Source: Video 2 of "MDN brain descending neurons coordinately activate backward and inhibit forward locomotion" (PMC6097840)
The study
The authors look for brain neurons that control crawling direction in Drosophila larvae, switching chosen neurons on or off with light, filming the animals and mapping the circuit by electron microscopy.

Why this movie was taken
It is one of a pair of films, with and without all-trans retinal (ATR), the co-factor that the light-gated activator Chrimson needs to work. This is the film without ATR (title card: "MDN Split 1 > Chrimson, No ATR"). A third-instar larva carries Chrimson:mVenus in the neurons labelled by the Split1 line, which include the MDNs (brain descending neurons) and some others. It crawls freely on an agar arena and appears dark on a pale background in low transmitted light; no fluorescence is shown. Single view. The caption gives 15 s without optogenetic light, then 15 s under green light (0.5 mW/mm2); the label "ON" appears in the last frame, presumably marking the green light. The methods give recording at 5 frames per second. No clock or scale bar is visible in the supplied frames.

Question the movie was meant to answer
How does a larva without ATR move before and during the green light, and does its movement change when the light comes on?

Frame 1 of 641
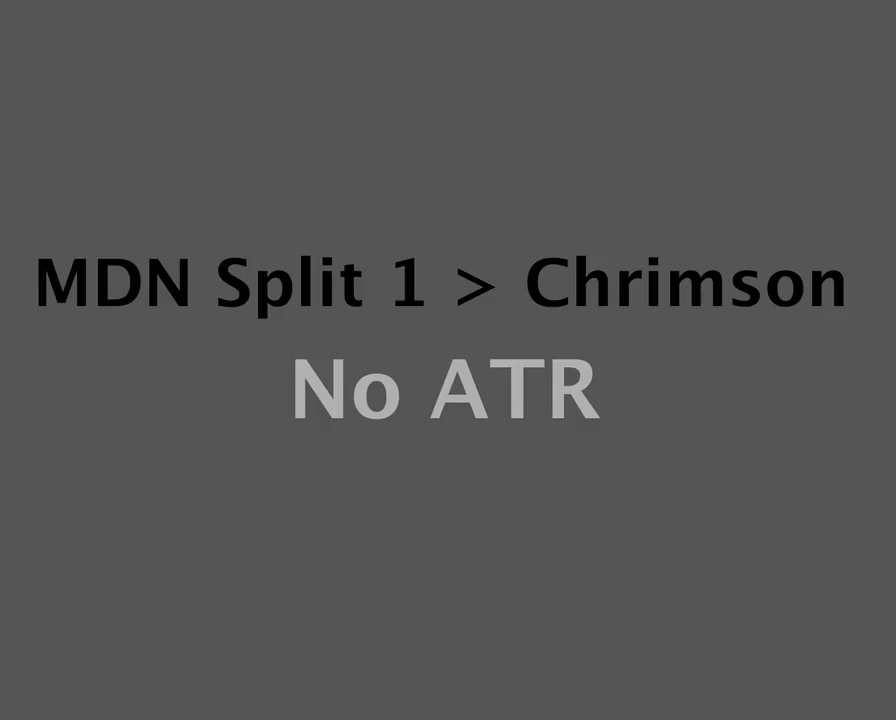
A Drosophila larva crawls by passing waves of muscle contraction along its segmented body wall. From other work, forward waves run from tail to head and backward waves from head to tail, both driven by motor neurons and premotor circuits in the ventral nerve cord. Descending neurons carry brain commands to that cord, and the MDNs are candidates for setting crawling direction. Here the Split1 line puts Chrimson, a light-gated cation channel, into the MDNs and some other neurons. Chrimson needs retinal bound in its core to absorb light and open, so with ATR green light should depolarise these cells. Without added ATR, most of the channel protein should stay insensitive to light, although traces of retinal from the diet could leave a little function.

This animal therefore tests what the light does by itself. A pause or turn at light onset could be ordinary light sensing rather than MDN activity. The Bolwig organs are the likelier sensor: in other work larvae steer away from green light, and this needs the larval eye's Rh5 photoreceptors (PMC5397426). The class IV sensory neurons of the body wall are better known for blue and ultraviolet responses (PMC7605633, PMC8967384).

The frame is only the title card, naming the genotype and "No ATR"; no larva is visible yet, so its posture, direction and crawling rhythm before the light remain unknown.

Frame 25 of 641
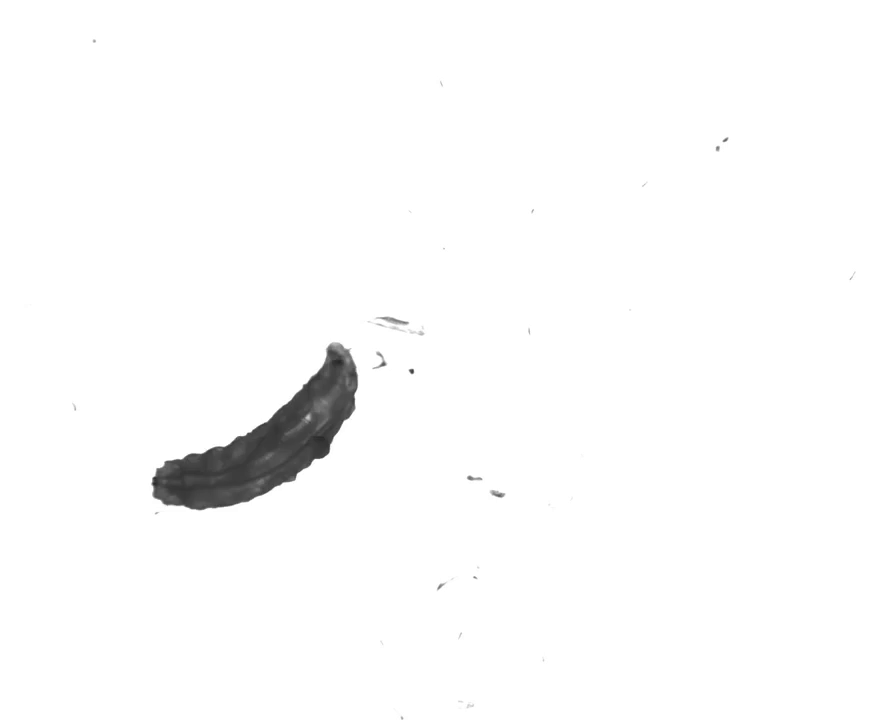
The larva is on the agar before the green light, with its body curved to one side, which gives a baseline for posture but not yet for crawling direction. Its tapered front end, pale at the tip with a dark spot that is probably the mouth hooks, is distinct from the blunt tail, where the two dark lines of the main tracheal trunks run back to what look like the posterior spiracles. Those trunks lie dorsally, so the animal is probably dorsal side up and bent to its left.

In other work, such bends come from stronger contraction of body-wall muscles on the inner side, often during head sweeps that sample the surroundings before a new heading. This curve could be such a sweep or part of a curved run. With no "ON" label, it cannot be a response to the green light. One posture cannot show which way a contraction wave is travelling.

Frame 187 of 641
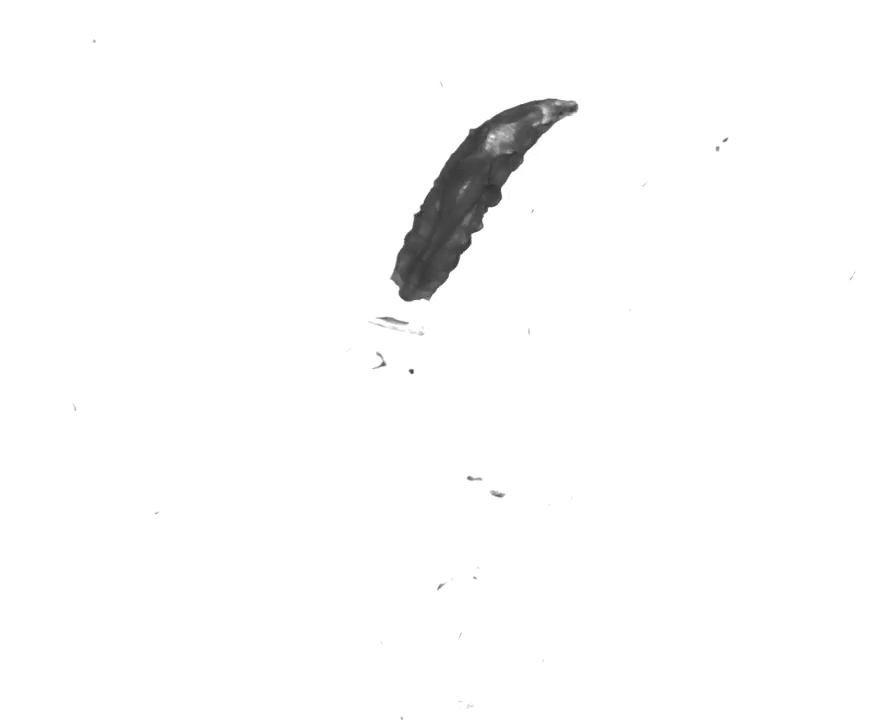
The larva has crawled forward by more than one body length in six strides: its tail advances in discrete steps about 1 s apart, each worth nearly a fifth of a body length, and ends beyond where its head had been. No "ON" label is present, so this is its baseline without green light, and a stride of about 1 s matches third-instar larvae in other work (PMC9199175). In other work, each forward stride comes from a contraction wave started in the tail segments by ventral nerve cord circuits and passed toward the head. The tail rests only briefly between steps and never reverses, so the forward programme repeats without a long pause.

The rear body axis rotates to the animal's left during the first two strides, so the earlier left bend belonged to a turn that set this heading. With the last stride the front bends to the right, its anterior segments narrow and extended while the posterior ones stay broad and folded, consistent with a new head sweep or the start of a steering correction. The nerve cord's forward programme and bending on either side therefore work before the light.

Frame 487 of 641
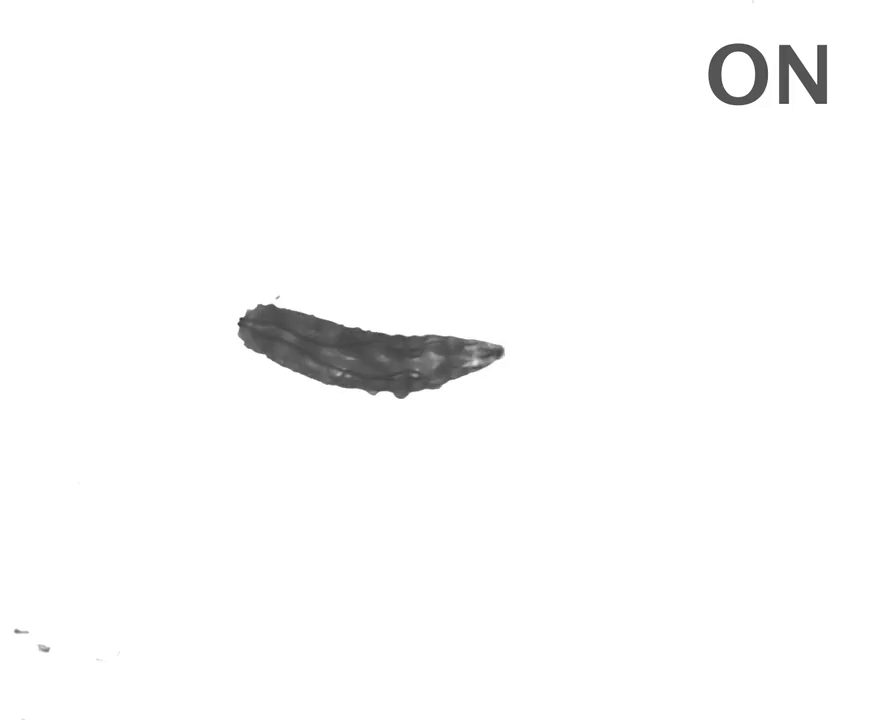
The larva makes a large right turn and crawls on, all before the green light, which has been on for only about 0.2 s by this frame. The right bend seen earlier did not start this turn, because the front first straightened. After further forward crawling, the larva stopped its tail for nearly 2 s while it bent the front left, then swept it right until the body was folded at roughly a right angle. It then crawled along the direction of that second sweep, bringing the rear into line about 70 degrees to the right of its old heading. In other work, such manoeuvres alternate one-sided contraction of anterior segments with peristaltic waves that draw the rear round the bend (PMC3156121).

Forward strides then resumed, followed by another pause of more than 1 s in which the head swept right and then left, and by one stride along the left bend. The head ends about 1.4 body lengths from its earlier position, measured against marks on the agar because the field was shifted; part of the larva was briefly out of view.

The left bend held at light onset was therefore already in place. Head and tail hardly move in the first 0.2 s of light, with no immediate recoil, but this is too short to judge a response.

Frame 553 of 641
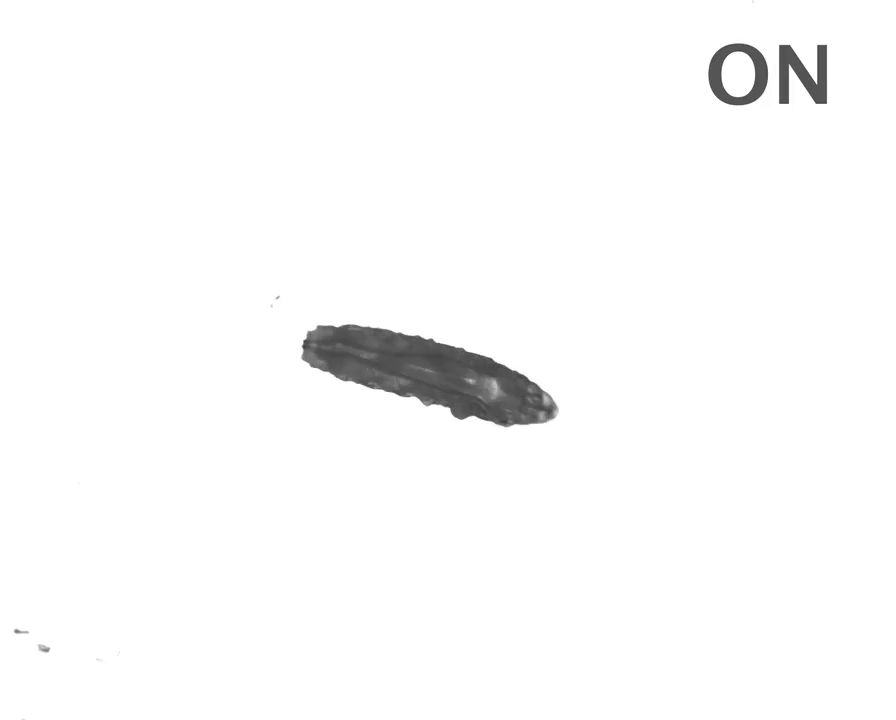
The larva holds its tail nearly still for about the first 1.4 s of green light, sweeps its head from left to right, then resumes forward crawling. The left bend unwinds as the front lengthens, and the front then swings sharply to the right 0.8 to 1.0 s after the light came on, probably as left-side muscles relax and right-side muscles contract more strongly. Next, the tail steps forward while the head tip gains much less ground, so the stretched body shortens and ends straighter, consistent with a contraction wave starting at the tail. The front is now broad and blunt, as if that wave has reached the anterior segments.

The larva ends on nearly the heading it held before the last left sweep, so it has abandoned that leftward direction. In other work, a larva that fits only one peristaltic wave between two sweeps rejects the first direction and accepts the second (PMC3156121), and this animal also took one stride between its left and right sweeps. Net progress is about a quarter of a body length, with no backward step of the tail. Forward crawling therefore persists under light without added retinal. This sweep continues a search begun before the light, and a similar pause occurred in the dark, so ordinary exploration is the simpler reading. A contribution from its own photoreceptors to this last swing cannot be excluded.

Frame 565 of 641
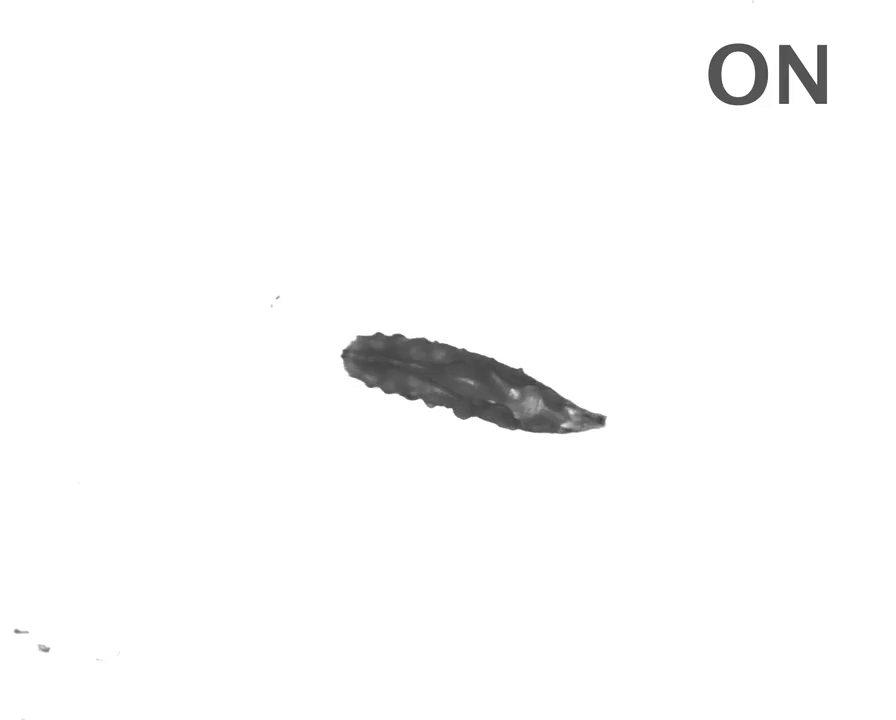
The larva launches its next forward stride under green light, moving head and tail forward together within 0.4 s. The blunt anterior segments lengthen into a narrow cone and the head tip at first advances about twice as far as the tail. This supports the earlier reading that a contraction wave had reached the front, since relaxation there would let the head reach forward. The tail then gains more ground than the head while folds deepen along the rear, consistent with the next wave starting in the tail segments. In other work, head and tail are described as coupled like a piston: as one wave reaches the head, the tail is moved forward and the next wave begins (PMC9199175). The dark spot at the extended tip is probably the mouth hooks, which in other work anchor the front as the rear catches up.

The head gains nearly a fifth of a body length, as in a stride before the light, and the tail about a seventh, so its step is not quite finished and the wave has still to travel forward. The heading is almost unchanged, with no head sweep or backward step. The nerve cord can therefore start a forward stride of normal size in the light, as expected if Chrimson is largely inactive without added retinal.

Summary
The larva crawls forward in strides consistent with tail-to-head waves of body-wall contraction. In other work, ventral nerve cord circuits generate these waves and descending brain neurons can influence them. Here Chrimson is expressed in the MDNs and some other neurons, but without added ATR it should stay mostly inactive. The frames carry no clock; times below use the stated 5 images per second, which puts light onset 15.2 s after the larva appears, as the caption says.

Before the light, the larva finished a left turn and made six strides, about one per second (frames 25 to 187). It then paused, bent left, swept its head right to about a right angle and turned about 70 degrees right (259 to 379). After more strides it paused again, swept right and then left, and took one stride (421 to 475). The light came on at frame 481. The tail stayed nearly still for about 1.4 s, the head swept right, and crawling resumed near its earlier heading. From then until about 5 s into the light it made a series of forward strides (523 to 637), bending right again at the end.

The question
The movie answers this for one larva. Without ATR it crawls forward, pauses, sweeps its head and turns before the light, and does the same during the light. Light onset brings no backward crawling, collapse or lasting stop. Once crawling resumes, strides come about every second and the tail advances about 0.2 body lengths per second, the same as in the run before the light. The pause around onset resembles one in the dark, and its left bend was already present. In the paired ATR film, the larva's tail is moving backward within about 2 s of the light and the animal retreats by about a body length in 9 s, so such a reversal would have been seen here. This fits green light alone not driving reversal.

The film ends after about 5 s of light, not the 15 s in the caption, so later effects are unknown. One animal in each condition cannot measure how often pauses or turns follow light, and this film alone cannot show that MDNs control direction.

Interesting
1. A bend does not always become a turn. The right bend at frame 187 straightened, and the left bend near frame 265 gave way to a right turn. The left sweep before the light was followed by one stride, then dropped for a rightward one. This resembles the acceptance and rejection of head sweeps described in thermotaxis (PMC3156121). Confidence is moderate; tracking sweeps and final headings in many larvae would test it.

2. The right sweep 0.8 to 1.0 s after onset could be a light response, most likely through the Bolwig organs, since larvae avoid green light through them (PMC5397426). It also continues a search begun before the light, so confidence in a light response is low. Sweep rates aligned to light onset could be compared with dark periods, larvae lacking Chrimson, and larvae with silenced photoreceptors.

3. Head and tail step forward almost together (for example frames 553 to 565), although contraction waves take most of a second to travel the body. The end of one wave at the head may overlap the start of the next at the tail, with the body contents and fluid coupling the two like a piston, as in a published model (PMC9199175). Confidence in the overlap is moderate and in the mechanics low; segment tracking with muscle calcium imaging would test the timing, and pressure measurement the mechanics.

